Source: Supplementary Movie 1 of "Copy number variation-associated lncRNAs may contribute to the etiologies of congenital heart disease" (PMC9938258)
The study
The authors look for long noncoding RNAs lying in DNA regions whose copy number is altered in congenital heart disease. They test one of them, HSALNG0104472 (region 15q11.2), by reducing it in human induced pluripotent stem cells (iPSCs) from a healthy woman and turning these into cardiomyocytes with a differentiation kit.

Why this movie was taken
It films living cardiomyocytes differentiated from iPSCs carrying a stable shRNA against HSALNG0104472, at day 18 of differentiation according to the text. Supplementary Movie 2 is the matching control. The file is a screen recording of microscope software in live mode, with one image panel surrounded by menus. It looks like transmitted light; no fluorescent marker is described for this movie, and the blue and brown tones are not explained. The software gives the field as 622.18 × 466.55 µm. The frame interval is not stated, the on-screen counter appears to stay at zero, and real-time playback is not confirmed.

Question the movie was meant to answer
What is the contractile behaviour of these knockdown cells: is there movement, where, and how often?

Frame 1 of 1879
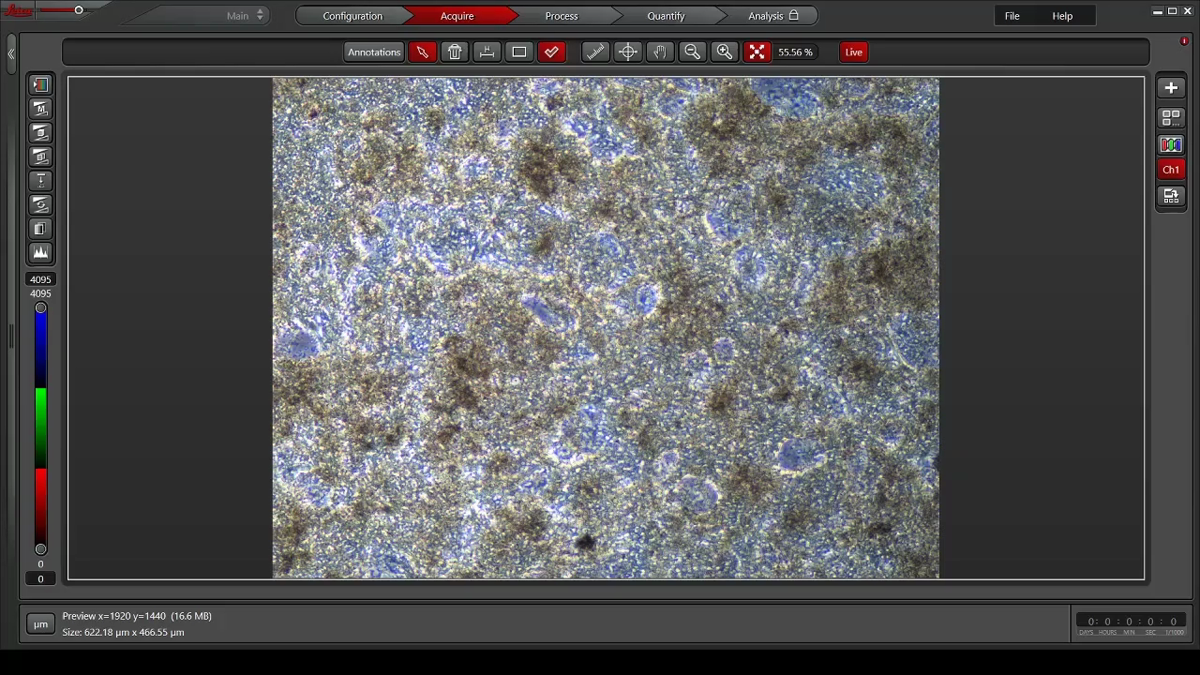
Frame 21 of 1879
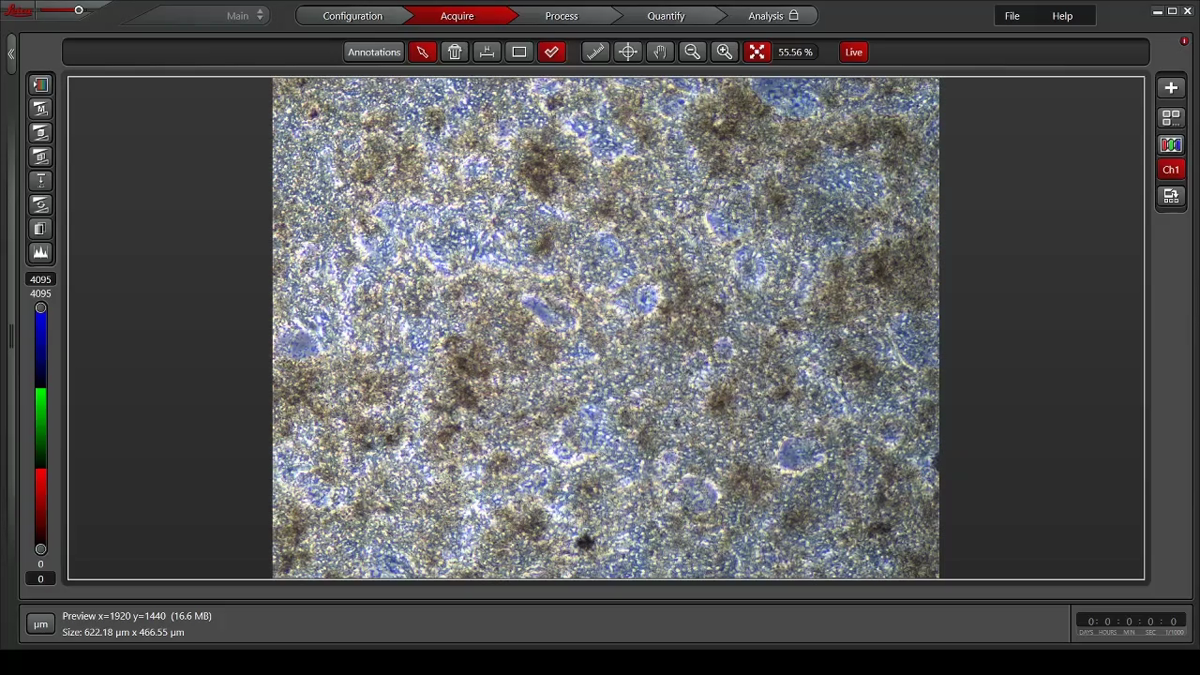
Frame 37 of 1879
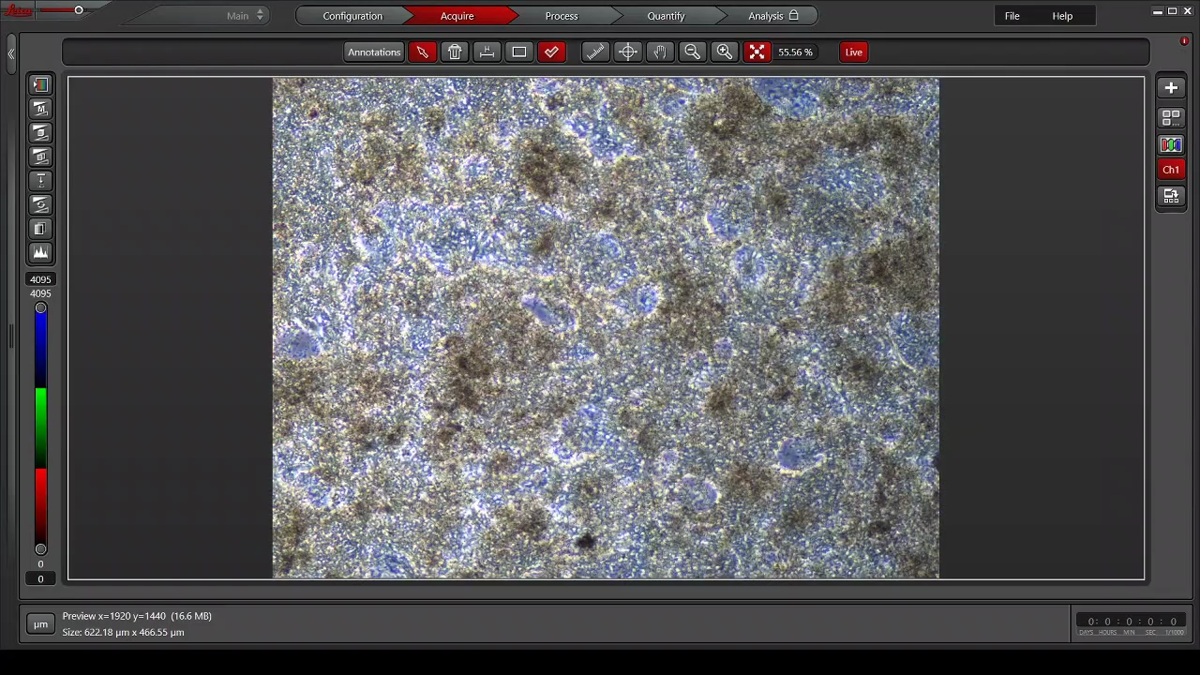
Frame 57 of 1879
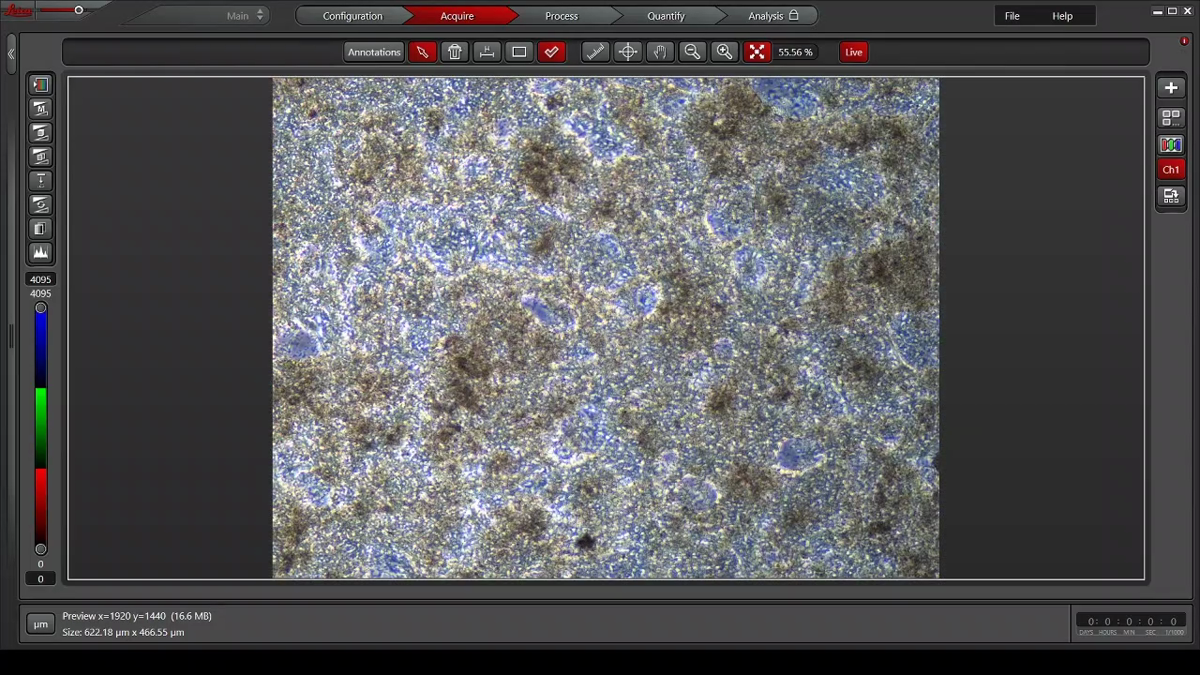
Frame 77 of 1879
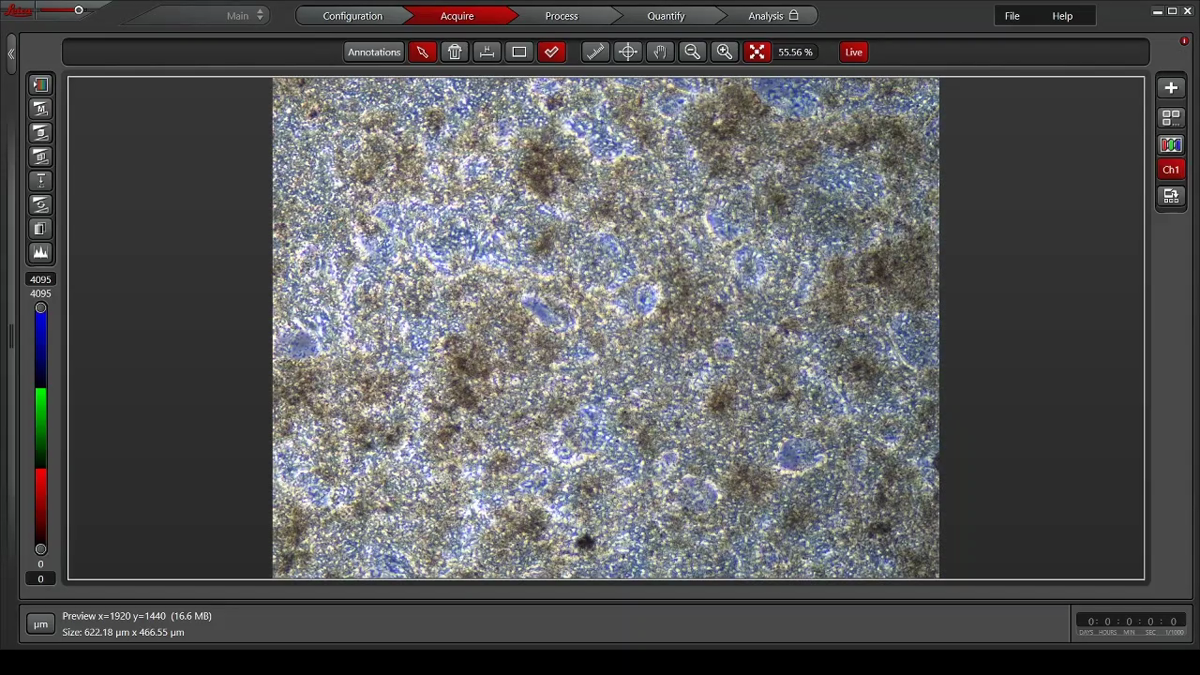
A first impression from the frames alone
A large but fixed delay between two groups that keep the same rhythm. The patch beyond the round gap leads by about 14 frames, nearly a fifth of a cycle, and the order is kept over 25 beats. At an unconfirmed 30 frames per second the straight-line speed is about 0.4 mm/s, far below the 9 to 11 cm/s cited in the notes for healthy iPSC-cardiomyocyte sheets. Steady order argues against two unlinked pacemakers. A long winding route, a few high-resistance junctions through non-cardiac cells, two entrained pacemakers or mechanical triggering could each give a stable delay. Two points do not establish a travelling wave, and the control is staggered too, so the knockdown need not be responsible.

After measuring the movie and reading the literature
A slow beat that turns around a quiet strip
In one dish of knockdown heart cells, the two patches with a fixed delay are two points in a very slow sequence of movement that takes about a whole heartbeat (2.5 s) to sweep clockwise around the end of a weakly moving strip, in a field only 0.6 mm wide.

What could not be tested comes first. There is no voltage or calcium signal, no wider field and no intervention, so what travels here is inferred from movement, and the evidence inside the field speaks against a loop closing there.

The first reader saw two patches keeping one rhythm with a fixed delay. That is real: the patch beyond the round gap leads the patch beside the central clump in 23 of 23 beats, by 17.7 ± 1.3 frames of a 75.6-frame cycle. The paper's 24 beats per minute implies about 30 frames per second, so the delay is about 0.6 s and the apparent speed about 0.36 mm/s.

Does onset change smoothly or jump? Both. Straight between the patches there is a 13.5-frame step within 15 µm; along the lower side the timing changes mostly in small steps. Over the whole field, peak movement passes from top-left to top-right, down the right side, then to the bottom and left-centre. All phases meet near one point, seen in both halves of the movie and by two trackers, and within about 70 µm of that point in 20 of 23 single beats. It lies near the end of a strip moving at half the usual speed, on thin cells beside a bright edge. Synchronous surrogate beats give no such point.

Some measurements go the other way. A 30%-onset map is untidy, with 13 singularities; only 13 of 23 single beats show exactly one; fewer than half of the local windows are smooth.

Slow relay around poorly moving barriers is best supported (0.7). Entrained pacemakers (0.2) would explain the abrupt steps. Passive pulling should not give half-second delays, though several foci pulling on each other was not simulated. Whether the wave feeds itself is open: the top-left front starts at the corner and the left edge is latest, so a loop could close only outside the view, and an outside source making a U-turn fits as well. Timing within 0.9 frame of a fixed clock over 23 beats suits either.

The control is staggered too, as an unreliable patchwork. One field per condition ties nothing to the RNA.

The paper gives only onset day and beat rate; Fig. 8 and Supplementary Fig. 10 are stills, counts and staining. Re-entry around lines of block is known in HL1-6 cells, and motion-mapped spirals in drug-treated human sheets, in cultures conducting at about 41-43 mm/s. What is left as new is the very slow, full-cycle order within 0.6 mm. Calcium or voltage imaging of a wider field, and a cut across the path, would decide.

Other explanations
1. Entrained separate pacemakers (0.2). For: nearly synchronous domains with abrupt steps; right/left-centre shifts r = 0.28. Against: graded phase on the detour, ordered full-cycle map. Not excluded; jitter is near the 4-frame sampling limit.
2. Mechanical triggering or passive dragging (0.08 as main cause). For: second speed peak 0.53-0.59 of the first, higher at boundaries; onset map untidy. Against: elastic pull over 0.2 mm should be practically instantaneous (established knowledge). My synchronous surrogate gives zero singularities but does not simulate several foci pulling on one another, so this is not fully tested.
3. Recording or analysis artefact (0.02). Two trackers and a frame-difference map agree; surrogate clean; no loops.
4. Unlinked pacemakers: rejected; lag sign fixed in 23 of 23 beats.
5. Knockdown effect on coupling: untested; one field per condition, and the control is staggered too.

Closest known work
Nearest: PMC6004038 (passages opened). HL1-6 monolayers show microscopic re-entry around lines or groups of blocked cells, core perimeter about 1.5 mm, conduction ~41 mm/s. Same: rotation around a line-like block at small scale. Differs: calcium-mapped mouse line, about 100 times faster.
PMC5715012 (passages opened): human iPSC cardiac sheets with non-myocytes; motion vectors show spiral waves after an IKr blocker; before drug 28 beats/min, 43 mm/s. Same: rotation seen from motion. Differs: drug-induced, fast.
PMC4452796 (passages opened): stable 255 ms re-entry with uneven delay in rat monolayers; faster and larger.
PMC3123623 (passages opened): fibroblast links between cardiomyocytes add 0.7-11 ms, slowing to 16 mm/s; 0.5 s would need far more.
PMC7210299 (passages opened): clusters in hiPSC-CM layers delay conduction and allow re-entry, mm scale.
PMC6177441 (abstract only): another lncRNA whose silencing slows conduction; a lead only.
Left as new: a full cycle of movement phase around one point within 0.6 mm at about 0.4 mm/s in undrugged human cells, in one movie.

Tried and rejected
Closed loop inside the field: left-edge timing is against it. 30%-onset map: no clean rotation. Control by fixed-period folding: 27% variance unexplained; by phase correlation, still a patchwork. My earlier idea that coarse sampling alone spoils the control map: rejected, the thinned knockdown movie keeps its singularity. Beat-shift correlations as a causal test: inconclusive. Looped footage: excluded in the knockdown movie.

